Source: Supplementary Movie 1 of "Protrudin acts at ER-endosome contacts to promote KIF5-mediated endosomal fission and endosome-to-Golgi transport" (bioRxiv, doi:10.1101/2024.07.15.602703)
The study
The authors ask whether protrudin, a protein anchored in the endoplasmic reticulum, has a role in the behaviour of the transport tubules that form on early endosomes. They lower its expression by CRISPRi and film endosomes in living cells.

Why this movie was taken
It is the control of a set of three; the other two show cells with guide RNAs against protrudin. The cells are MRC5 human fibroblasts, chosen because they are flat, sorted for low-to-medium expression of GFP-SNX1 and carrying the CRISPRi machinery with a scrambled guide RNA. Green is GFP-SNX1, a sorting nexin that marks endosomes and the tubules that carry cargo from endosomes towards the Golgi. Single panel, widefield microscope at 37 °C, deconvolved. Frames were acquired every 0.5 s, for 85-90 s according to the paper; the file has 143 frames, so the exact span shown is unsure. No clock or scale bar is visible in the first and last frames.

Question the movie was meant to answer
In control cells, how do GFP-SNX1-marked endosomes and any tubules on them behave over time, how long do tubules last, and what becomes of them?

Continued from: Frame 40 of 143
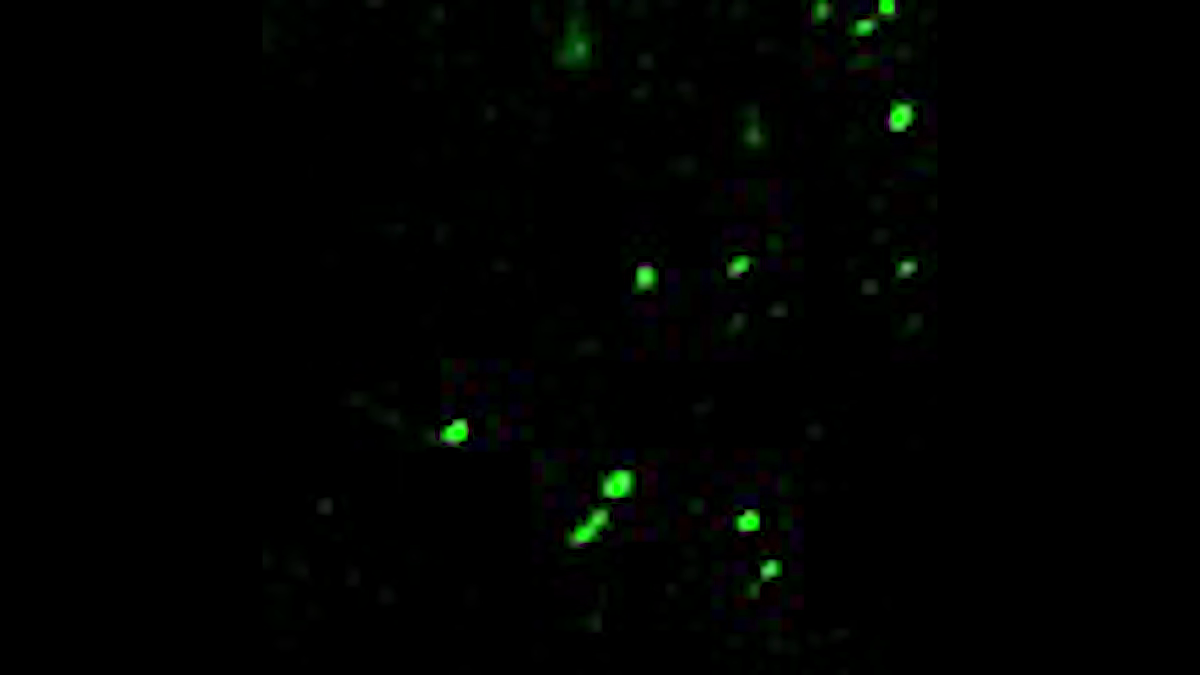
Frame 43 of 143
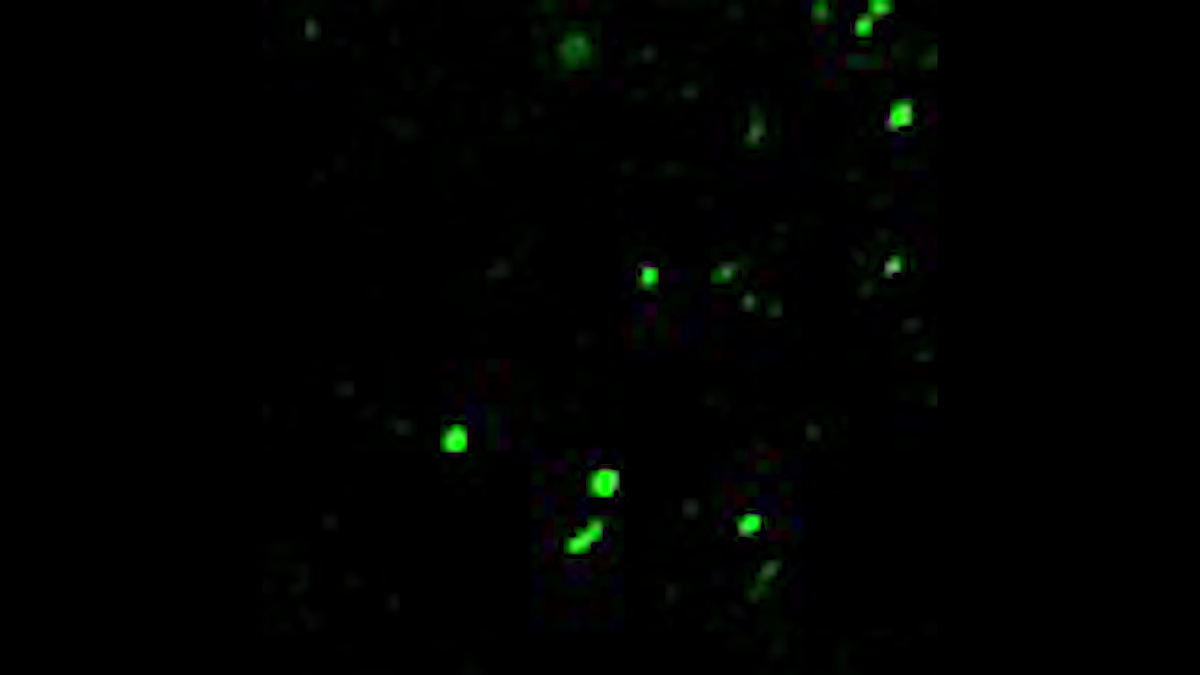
The re-formed SNX1-coated arm on the endosome below the large central one is holding: it stays long and slanted throughout these 1.5 s, so it has now lasted about 2.5 s. Its signal evens out from lobed to nearly smooth, which suggests one continuous tubule rather than two touching vesicles, though the lobes may simply be unresolved. No carrier leaves it. The whole structure slides along its own length, away from its large neighbour, as if a motor were pulling the leading end.

The lower-left endosome loses its faint tail and becomes compact, while the weak strand beyond it now reads as separate puncta barely above background. A tubule that broke is possible, but no link to this endosome was ever resolved, so drifting vesicles or loss of focus are serious alternatives.

The slender carrier stays where it was but dims strongly, mostly in the last half-second, and ends as a faint streak. Tilting or leaving focus is likelier than SNX1 dissociation, and no fusion is visible. The right central endosome steps inward, then dims and elongates; the puncta beside it were already there, so they are not evidence of release.

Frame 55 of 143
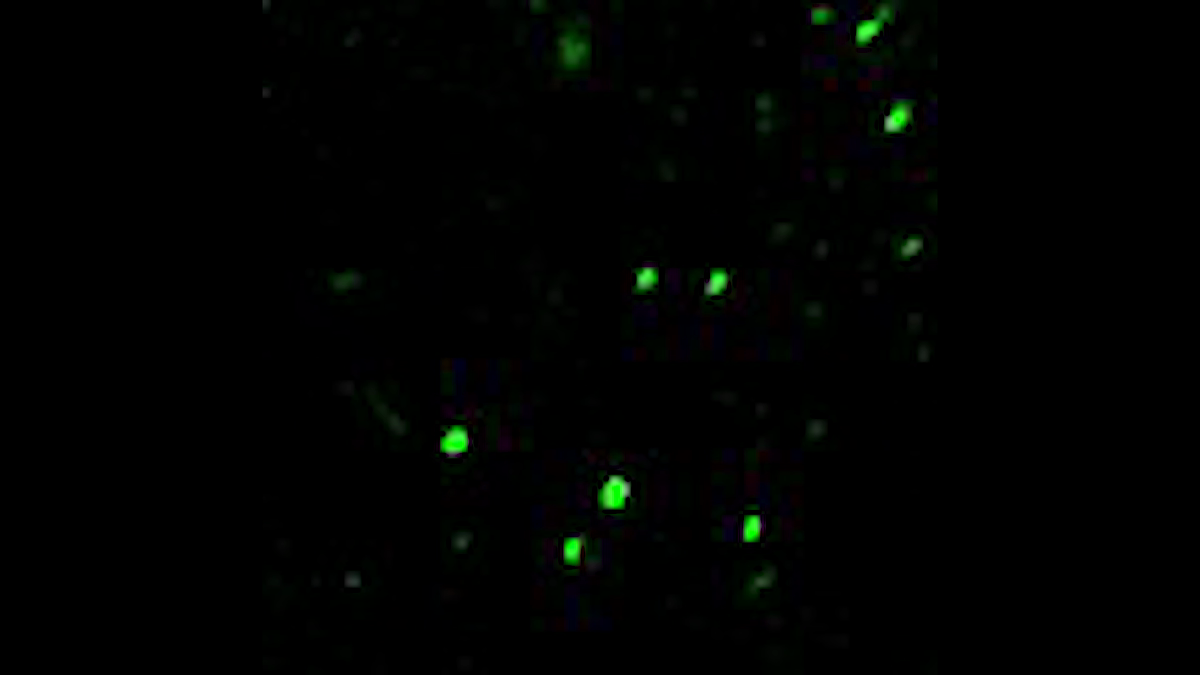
The SNX1-coated arm on the endosome below the large central one finally collapses, and it carries the endosome with it. Over the first 4 s the leading end, away from the large neighbour, edges a little farther out while the trailing end closes up behind it. The structure then shortens to a compact body lying where the leading tip had been, more than one body diameter from where this tubule began. The brightest part also moves to the leading end. A motor dragging the membrane along one track, with the rear following, fits this better than the arm drawing back into a fixed parent, although uneven tilt or focus could contribute. This second tubule lasted about 7 s. A faint punctum lies beside the endosome at the end, off the arm's axis, so a small released carrier cannot be excluded.

The slender carrier briefly brightens again, then becomes two weak puncta and finally a faint streak. Its recovery supports a focus or tilt change behind the earlier dimming; it has lingered here about 13 s without visible fusion.

The weak strand beyond the lower-left endosome reads as a line again at the end, but barely above background and with no resolved parent, so this adds little. The right central endosome regains brightness, then moves inward mainly in the last 2 s, probably on a renewed motor run.

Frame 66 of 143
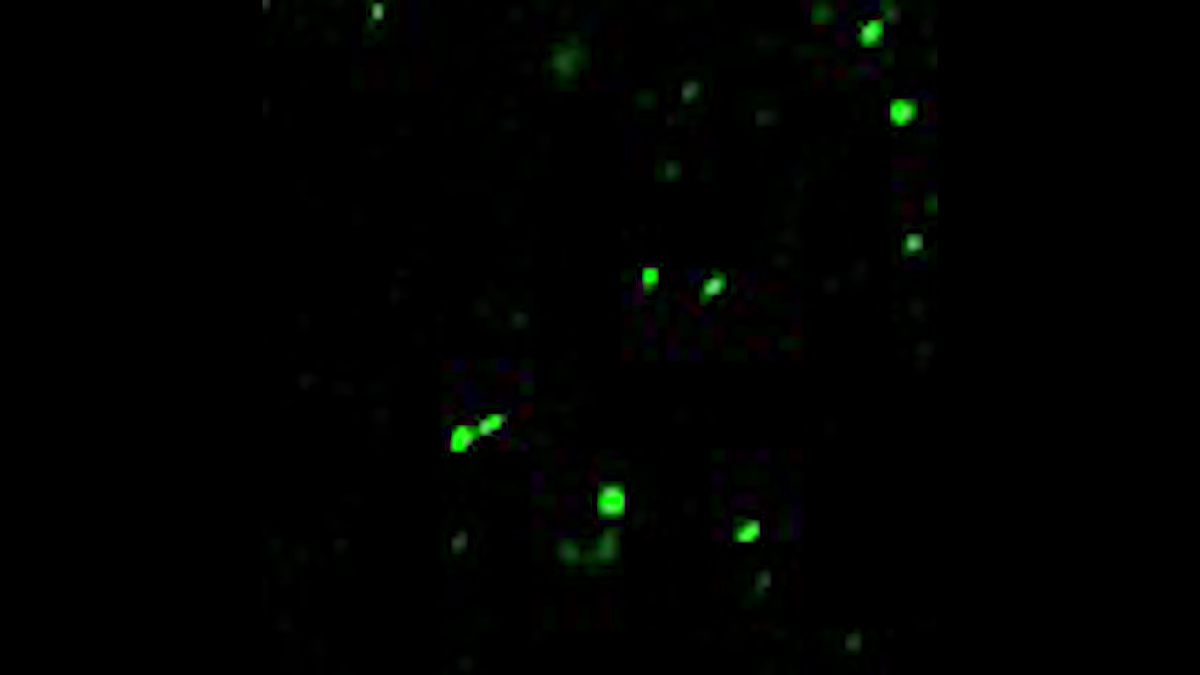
The lower-left endosome now builds the clearest tubule of the movie and may be starting to cut it. It is compact at first, tapers after about 2 s, then over the next 2.5 s draws SNX1-coated membrane out on the same side as its earlier short projection. Growth from one body argues against a touching neighbour here and fits motor pulling on BAR-domain-stabilised membrane. In the last second the tubule narrows at its base, leaving a bright, elongated distal piece joined by a faint neck. This could be constriction before fission, but the piece has not moved away, and a stretched, SNX1-poor neck would look the same.

The endosome below the large central one dims sharply within about 1 s and becomes two weak lobes joined by a faint curved bridge. The punctum beside it may therefore have been part of a tubule; defocus probably contributes to the dimming.

The strand beyond the lower-left endosome fades, its fate unresolved. The slender carrier lingers, unfused, for about 18 s now.

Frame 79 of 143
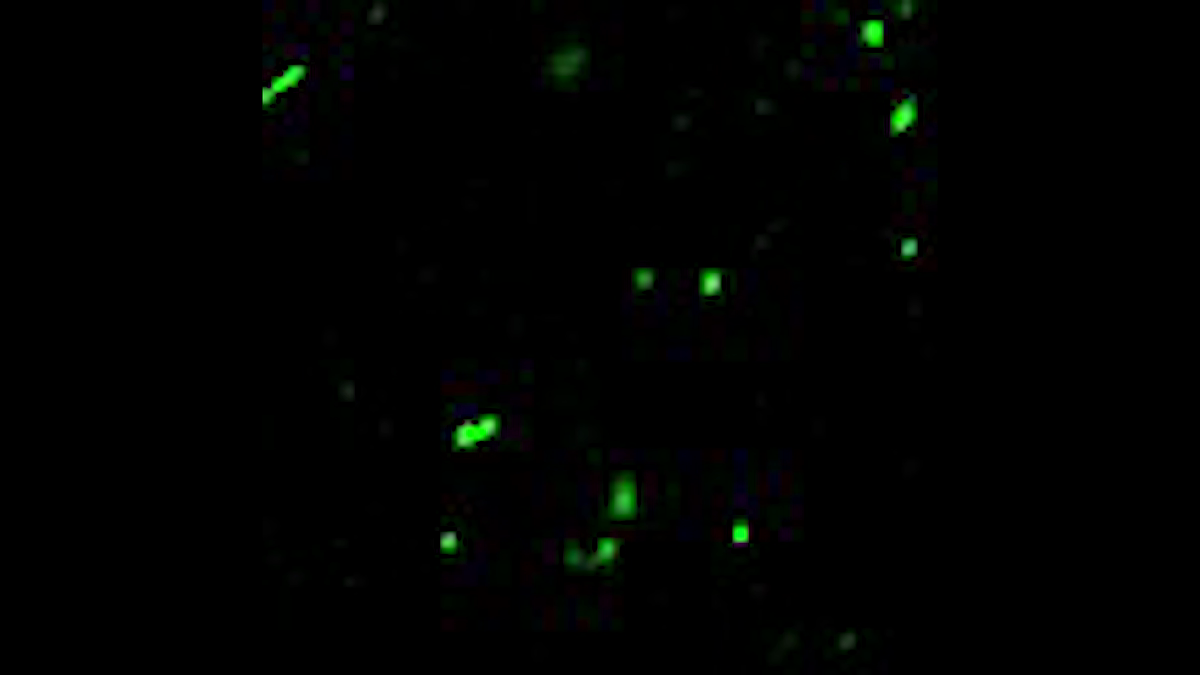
The lower-left endosome holds on to its tubule for the whole interval without cutting it. The narrow waist near the base does not simply refill: it fluctuates for about 4 s, deepening again about 1.5 s in, before it evens out. The SNX1-coated tubule, with its body about two and a half endosome diameters long, then shortens over the last 3 s by roughly a quarter into a thick, two-lobed stub. Its total signal hardly changes, so coat and membrane are being gathered in rather than lost. Falling motor tension and retraction could do this, but so could a tubule changing shape before scission. It has lasted roughly 10 s.

Next to the upper-left edge of the field, a bright SNX1 tubule appears and lengthens inward over about 5 s. It still reaches the edge, so it may be growing from an unseen endosome or be a carrier sliding into view.

Below the large lower central endosome, the two lobes keep their curved bridge for all 6.5 s while one brightens, favouring a connected tubule. The large endosome itself stretches away from them and dims, perhaps with defocus. The slender carrier disappears after about 23 s; its neighbour does not brighten, so fusion is unsupported.

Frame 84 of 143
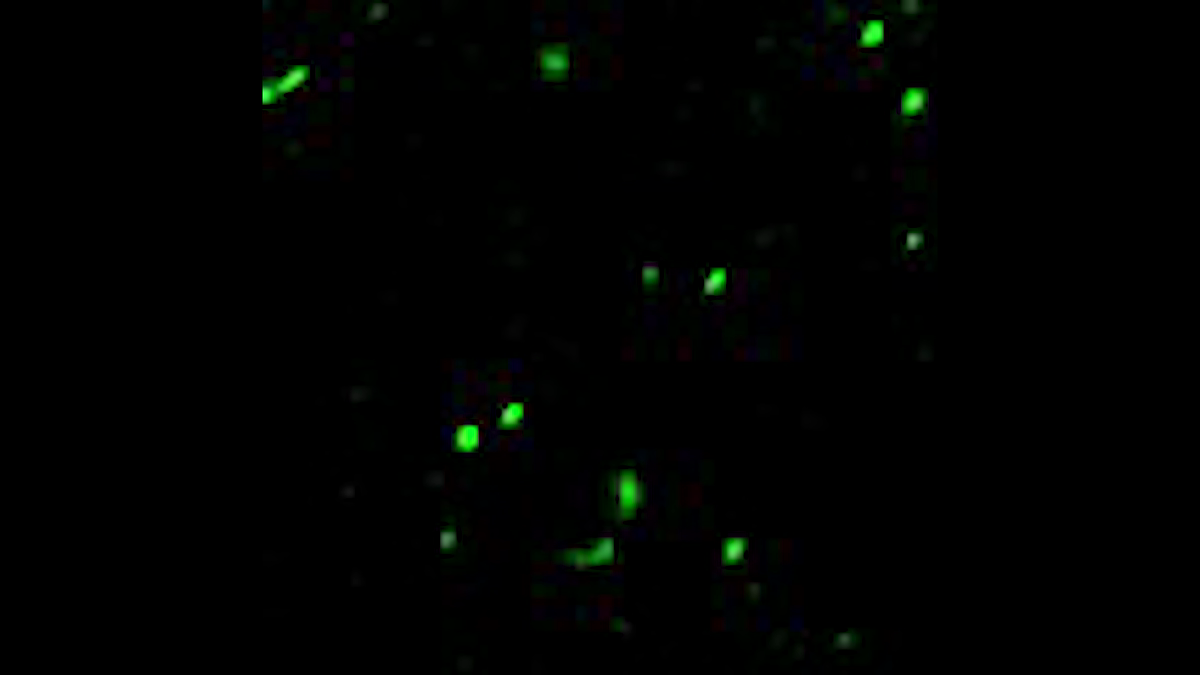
The lower-left endosome now releases the end of its tubule, the most convincing fission so far. Within 0.5 s the thick two-lobed stub lengthens slightly and regains a waist, and by 1 s the SNX1-coated distal piece is separate. The break lies close to where the fluctuating waist had been seen up to 7 s earlier, as if that site had been prepared for cutting. The gap then widens over the next 1.5 s as the piece, still slightly elongated, moves outward along the old tubule axis while its parent stays compact and nearly in place. Scission came about 11 s after the tubule began to grow. Motor pulling on a constricted neck, probably helped by actin or ER contact, could produce this, although none is labelled and a very thin SNX1-poor tether could remain. In other MRC5 cells more than 80% of GFP-SNX1 tubules broke where they crossed an ER tubule (PMC5412567).

The bridge between the lobes below the large central endosome fills into one curved, tapering structure, strengthening the connected-tubule reading. The tubule at the upper-left edge fluctuates in length without net growth and is not released.

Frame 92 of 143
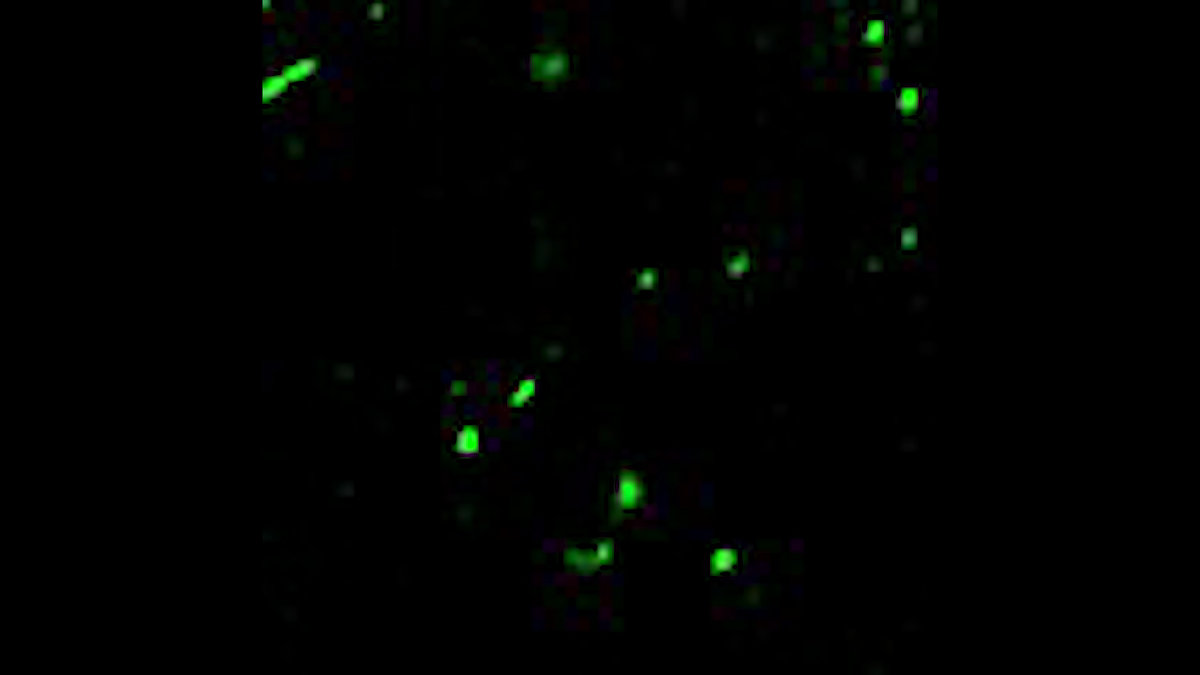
The released piece of the lower-left endosome's tubule now behaves as an independent carrier, which confirms fission much more firmly. It moves farther from its nearly stationary parent in two short runs separated by a pause of about a second. It stays slender and roughly aligned with its path, with no visible link back, so microtubule motors are probably hauling a SNX1-coated tubule that resists rounding up. A faint punctum appears beside the parent in the last second, on another side and without visible budding, so it is not evidence for a second release.

The tubule at the upper-left edge lengthens slightly and straightens. A narrow waist varies along it without opening into a gap, so uneven SNX1 coating is as likely as constriction. The curved structure below the large central endosome, now about 13 s old, stays connected despite changing brightness.

The right central endosome reverses outward in the last 1.5 s, consistent with a switch between opposing motors.

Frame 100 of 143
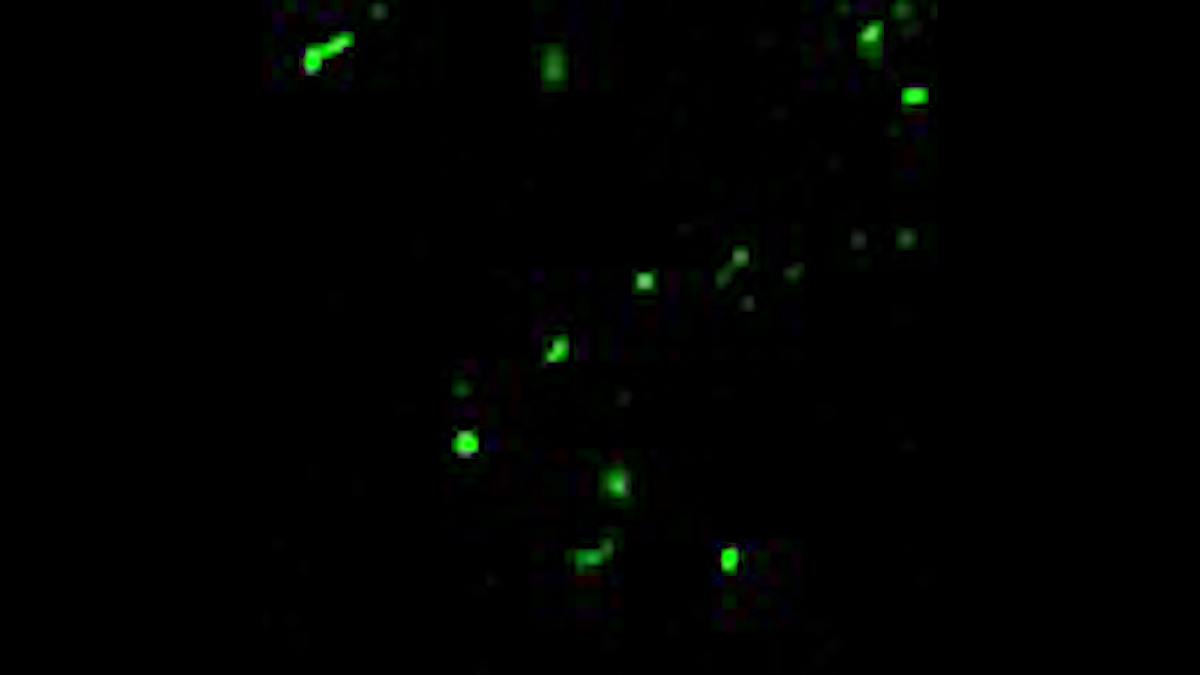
The carrier released from the lower-left endosome advances in stops and starts. After pausing for about 1.5 s it takes a short step in 1 s, pauses again for about a second, then begins a much faster run in the last half-second, all in roughly the same outward direction, probably on one microtubule track. Its parent stays compact and in place. A faint SNX1 punctum lay ahead of it, and by the end the carrier occupies that spot with no separate punctum beside it. Fusion is possible, but the carrier does not brighten, so docking or overlap would look the same.

The upper-left tubule moves clear of the field edge, mostly within the first 2 s, revealing a thicker body behind a thinner leading arm. It is therefore a mobile tubulated endosome or large carrier, and its earlier "growth" was probably largely entry into view. The arm stays attached as the body bends.

The right central endosome dims and ends with a faint, slanted tail, perhaps a thin tubule. The curved structure below the large central endosome persists, now about 17 s old, without releasing anything visible.

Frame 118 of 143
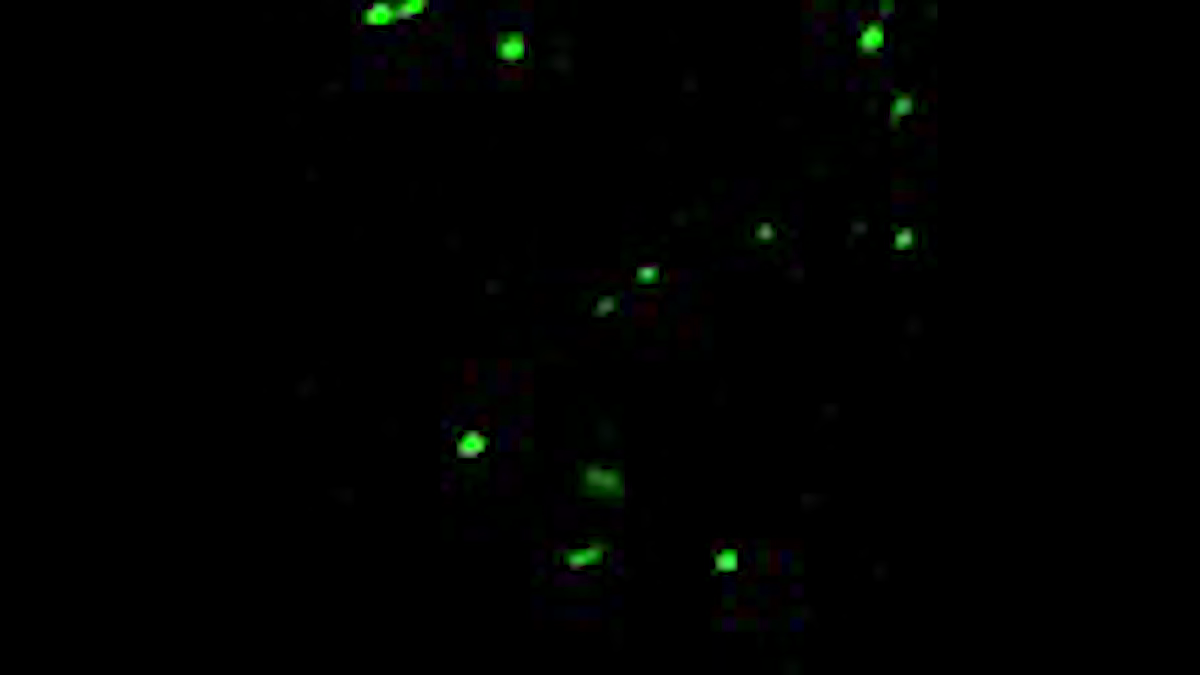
The carrier released from the lower-left endosome carries on with the fast run it had just begun, again along the same outward line, covering about half of its whole path in about 1 s. It then stops beside the small central endosome and stays there for the remaining 7.5 s. Such a burst between long pauses is typical of motor-driven transport. A faint punctum remains where it had passed, so the overlap in my last note was probably passing rather than fusion. The carrier dims mostly within 3 s of arriving but stays separate and its neighbour does not brighten lastingly, which favours pausing or tethering over fusion. Its parent stays compact and does not tubulate again.

The right central endosome loses its faint tail within 1.5 s without an obvious new fragment, then moves outward and stops, favouring retraction. The curved structure below the large central endosome loses its weak side arm and shrinks from about two endosome diameters to a short, smooth rod, now about 26 s old. A clearly elongated form has thus outlasted the tubule seen to divide, apparently drawing in slowly without visible scission, although the short rod itself may be no more than a stretched endosome.

The upper-left tubulated endosome swings flatter and partly leaves the field, its waist narrowing again, with no release seen.

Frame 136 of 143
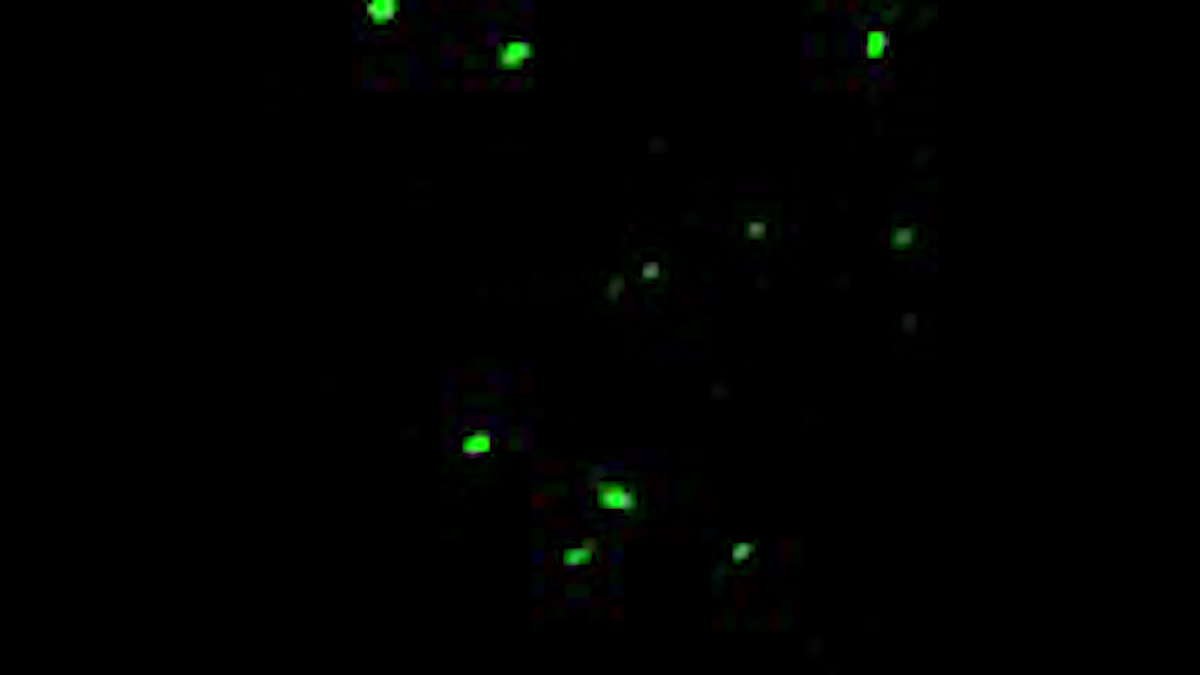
The tubulated endosome at the upper-left edge probably divides, giving a second fission event. Its arm first draws in, leaving a broad body by 3 s. At 4 s an SNX1 punctum stands apart and the body shrinks by about a third in the same half-second, roughly the area the punctum gains, as expected if one membrane has split in two. The punctum then wavers, dims and is lost at the edge of the field within 2.5 s, leaving the body compact. Shortening also preceded the lower-left endosome's scission, but a link outside the field cannot be excluded and no long independent run was seen.

The large lower central endosome recovers from a faint blur to a bright, compact body, mostly between 1.5 and 4.5 s, so its dimming was largely defocus. The rod below it lengthens and thins, then shortens in the last 1.5 s with a faint spot at one end. Now about 35 s old, it has no established release.

The lower-left endosome's carrier stays separate from the small central endosome, about 16 s after arriving, further favouring tethering over fusion. The endosome at the upper right leaves the field in two outward runs, probably motor-driven.

